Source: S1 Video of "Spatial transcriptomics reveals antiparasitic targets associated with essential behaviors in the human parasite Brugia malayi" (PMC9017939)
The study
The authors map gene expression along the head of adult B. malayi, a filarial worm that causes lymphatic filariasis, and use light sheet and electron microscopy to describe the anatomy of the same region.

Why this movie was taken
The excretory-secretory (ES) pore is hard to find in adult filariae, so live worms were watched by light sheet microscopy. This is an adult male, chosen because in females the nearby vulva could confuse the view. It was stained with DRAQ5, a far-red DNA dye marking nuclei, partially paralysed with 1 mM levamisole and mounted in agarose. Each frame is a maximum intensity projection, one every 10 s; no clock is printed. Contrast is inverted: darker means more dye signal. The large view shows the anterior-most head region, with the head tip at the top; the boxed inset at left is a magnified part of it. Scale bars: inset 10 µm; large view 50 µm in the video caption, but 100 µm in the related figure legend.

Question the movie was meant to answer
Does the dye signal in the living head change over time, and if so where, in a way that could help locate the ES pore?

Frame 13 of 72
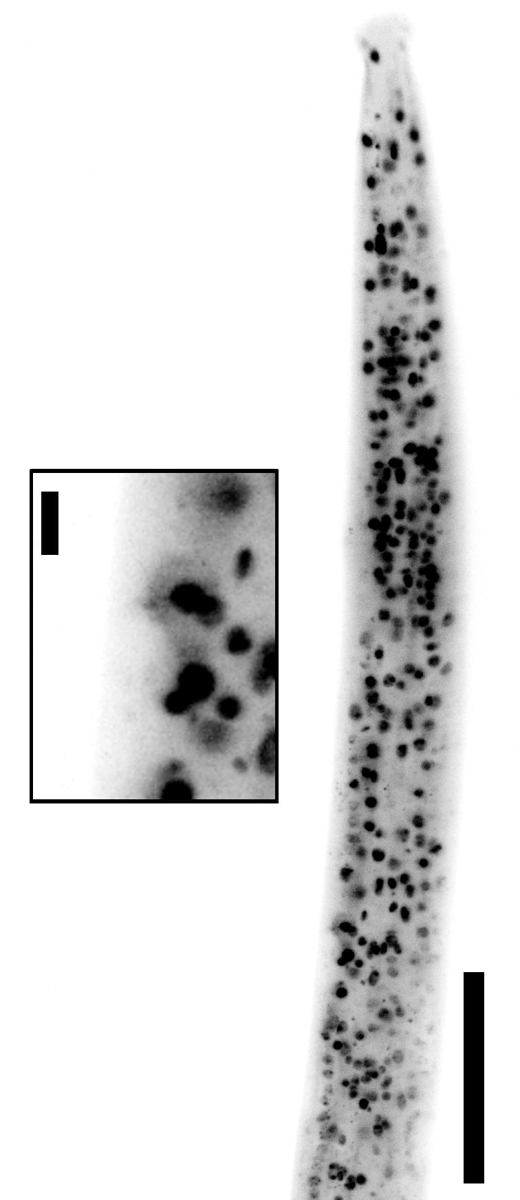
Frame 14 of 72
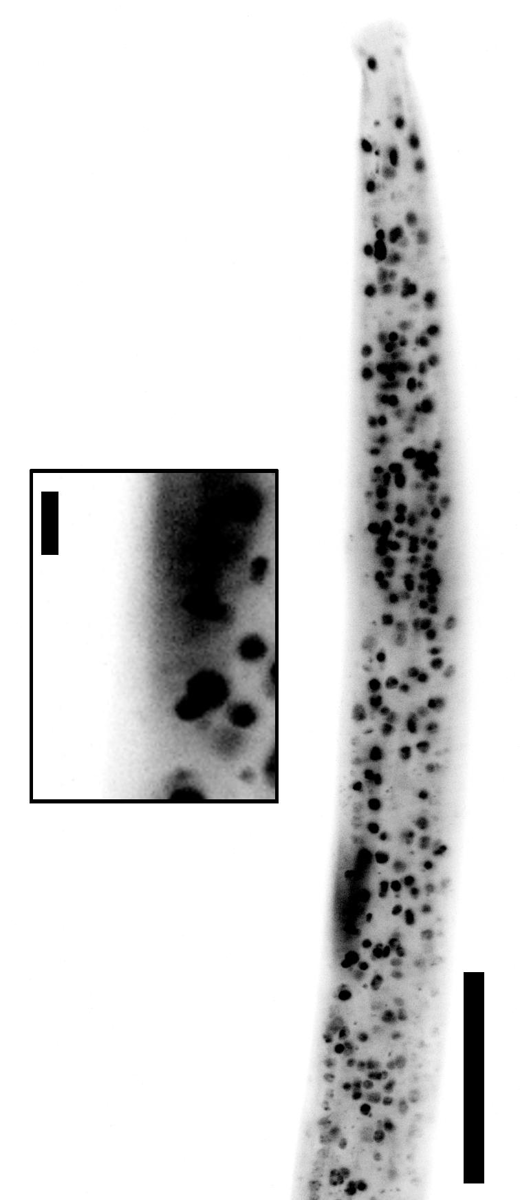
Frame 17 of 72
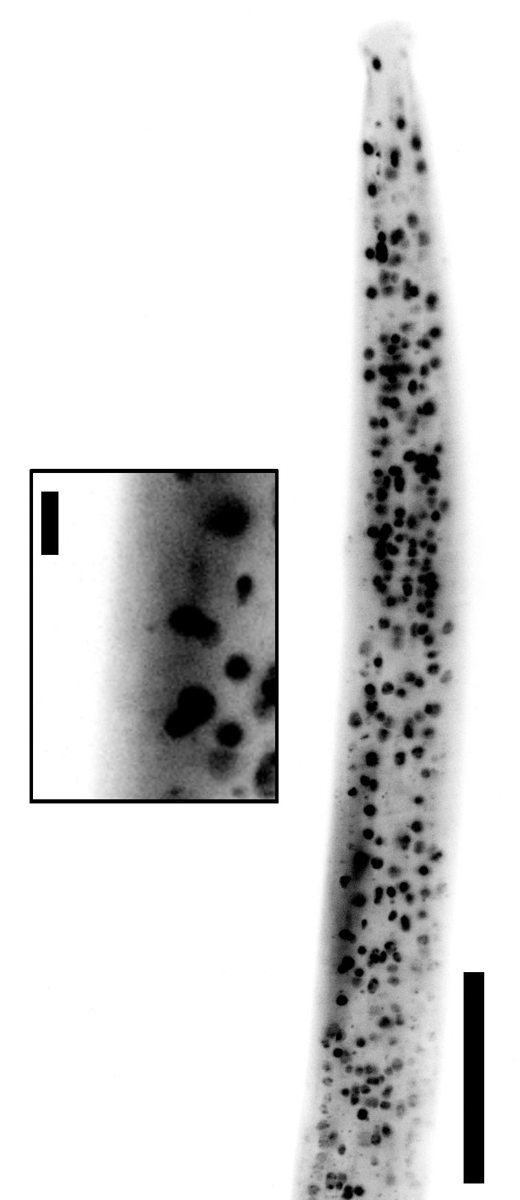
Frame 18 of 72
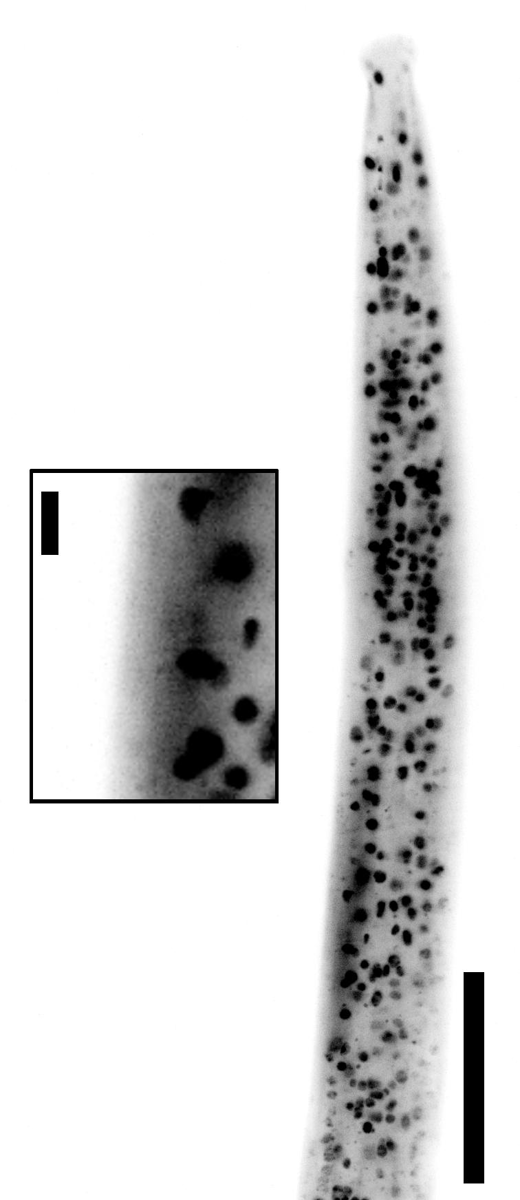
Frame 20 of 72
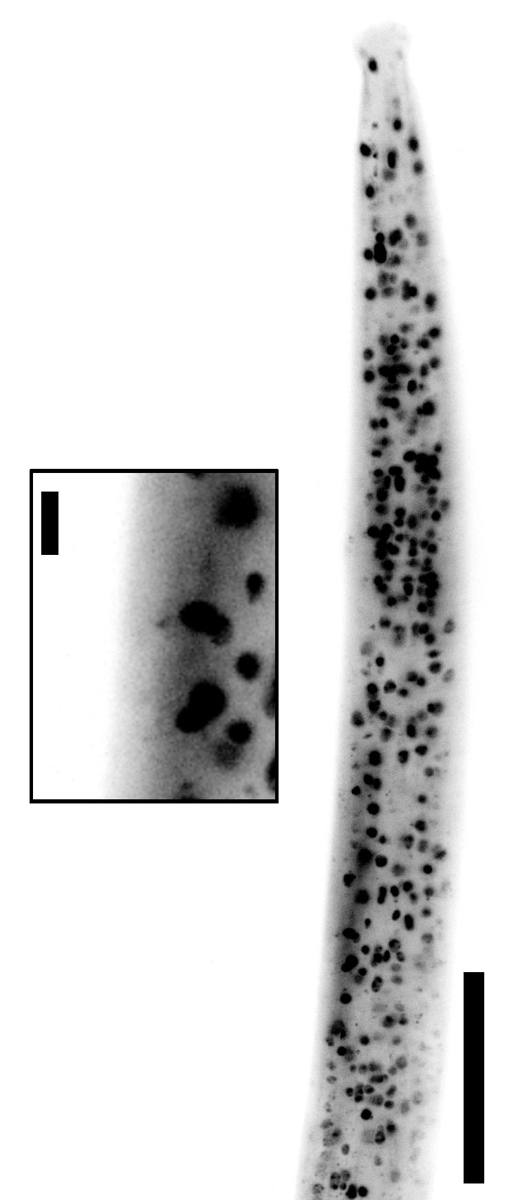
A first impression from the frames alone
Abrupt large dye release at one flank site, followed by redistribution. Seen: frame 13 shows only the usual weak haze. By frame 14 a dense cloud masks the pair, then broadens and pales through frames 15-20 while distant nuclei stay sharp. Known: nematode ES systems open through a ventral duct and pore. Inference: ES fluid carrying dye or dye-binding nucleic acid was discharged, so this is the best place to look for the pore. A dye leak from a damaged cell would look similar, and no opening or external plume is resolved.

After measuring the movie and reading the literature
Dye burst lingers along one worm flank
In one live filarial worm, a DNA dye suddenly appeared along one side of the head near the suspected excretory pore, then spread lengthwise and faded only partly over about three minutes, with no visible plume leaving the worm.

The deciding tests (inside or outside the cuticle, cell alive or dead, pore or no pore) cannot be run on this file, and one test that could be run narrowed my reading.

The event is real, once, in one live adult male Brugia malayi. Nothing unusual shows on the left flank through frame 13. Ten seconds later a dense DRAQ5 cloud about 40 µm long covers the flank centred about 424 µm behind the head tip, mostly ahead of the nuclear pair. Background and the rest of the head do not change, so rescaling or a splice does not explain it. The large bar is 100 µm.

The cloud then spreads. It lengthens from about 39 to 117 µm by frame 18, its peak halves, and neighbouring flank bins darken with a delay. Its transverse centre shifts inward from about 5 to 8 µm. The opposite flank hardly changes at onset, and no plume is seen, though the outside is clipped to zero. The summed flank signal keeps 92% from frames 16-20 to frames 31-34 as displayed, but only 59-66% after correcting for slow general darkening. So most remains, and partial clearance is possible.

The first reader's interpretation is partly supported. The place is sensible: it matches the authors' ~430 µm, and a second, much smaller event in frames 48-53 falls at the same position in the same worm. That is 2 events in 1 worm. Outward discharge is not shown for the large event. The perinuclear process was masked, then reappeared at least as dark as before.

My best explanation, inferred at about 45%, is release into a layer under the cuticle on one flank. Close behind, at about 37%, is discharge through a pore into a thin film between cuticle and agarose. Counting for the film: signal as strong at the outline as inside, rim narrowing then recovery, partial decline, and a fading outside bulge in the smaller event. Nuclear darkening is mostly raised background and does not help. Cell damage remains possible as trigger.

The source paper already claims ES pulsing here and says stain was cleared; Fig 2B shows the smaller event, not this one. The one-sided lengthwise spread and incomplete loss were not found in passages read or in a limited search. This is a caution about one event, more than a discovery. Single-plane imaging with a viability dye and agarose tracer would settle it.

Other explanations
1. Discharge through an ES pore into a thin film between cuticle and agarose, partly cleared and partly re-absorbed (about 37%). For: strong edge signal; rim narrowing then recovery; 34-41% drift-corrected decline; outside-edge bulge in the second event; the authors' reading. Against: no plume (clipped display); one-sided; centroid moves inward. The perinuclear process is not visibly emptied: contrast 47-60 before, masked in f14-16, 34 at f20, mostly 65-75 in f28-34.
2. Leak from a damaged or dying cell (levamisole, light, mounting). This is a trigger compatible with the best explanation, not a separate share; about 35% as trigger. For: single large event, signal lingers. Against: no nucleus seen to vanish; a second event at the same site. No viability dye mentioned in the passages read.
3. Scaling, splice, focus or motion artefact (under 3%). Against: f13 and f14 share background 0, body mean 127.5 vs 128.1, correlation 0.976. The true discontinuity is f36/37.
4. Contraction piling up stained tissue (under 5%). Against: nuclei did not converge. The rest is unassigned.

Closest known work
Nearest: PMC9017939 (source, passages opened): same movie, same site, ES pulse claimed and stain said to be cleared. Left as new: for 1 large event, the lengthwise one-sided spread, inward shift and incomplete loss.
PMC10319439 (passages opened): same parasite; clear filarial ES morphology restricted to microfilariae; no live adult pore dynamics in passages read.
PMC4544663 (opened): excretory cell posterior to the nerve ring in B. malayi L3; no adult pore position in the one passage returned.
PMC4874355 (passages opened): cites duct pulsation with fluid leaving the pore in C. elegans dauers; outward flow, other species.
PMC3720247 (passages opened): C. elegans death fluorescence goes from punctate to diffuse and spreads between tissues; similar sudden internal redistribution, but endogenous intestinal fluorophore in dying worms.
PMC5391593 (search result only, not opened).
Search covered only openly licensed titles and abstracts.

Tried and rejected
My first claim of 'no clear loss' was narrowed: three drift corrections give a 34-41% decline. Darker nuclei are no longer used as strong evidence, because contrast rose only 4 grey (n=4) at the site, while opposite-side nuclei at the same level gained 14 (n=8). Controls: opposite flank, anterior bins, f1-13 near zero at onset. No rescaling or splice at f13/14; discontinuity at f36/37. No lost nucleus found; four local contrast drops, two in the cloud, attributed by me to raised background or misregistration. No plume, but display clipped. Inset tracking failed in f18, 21, 25, 33, 35, 36 (low scores or wrong object), so those values are unreliable. Registration worsens late (0.47 at f36). Gaussian fits unstable after f28. Time order of the two segments not established.

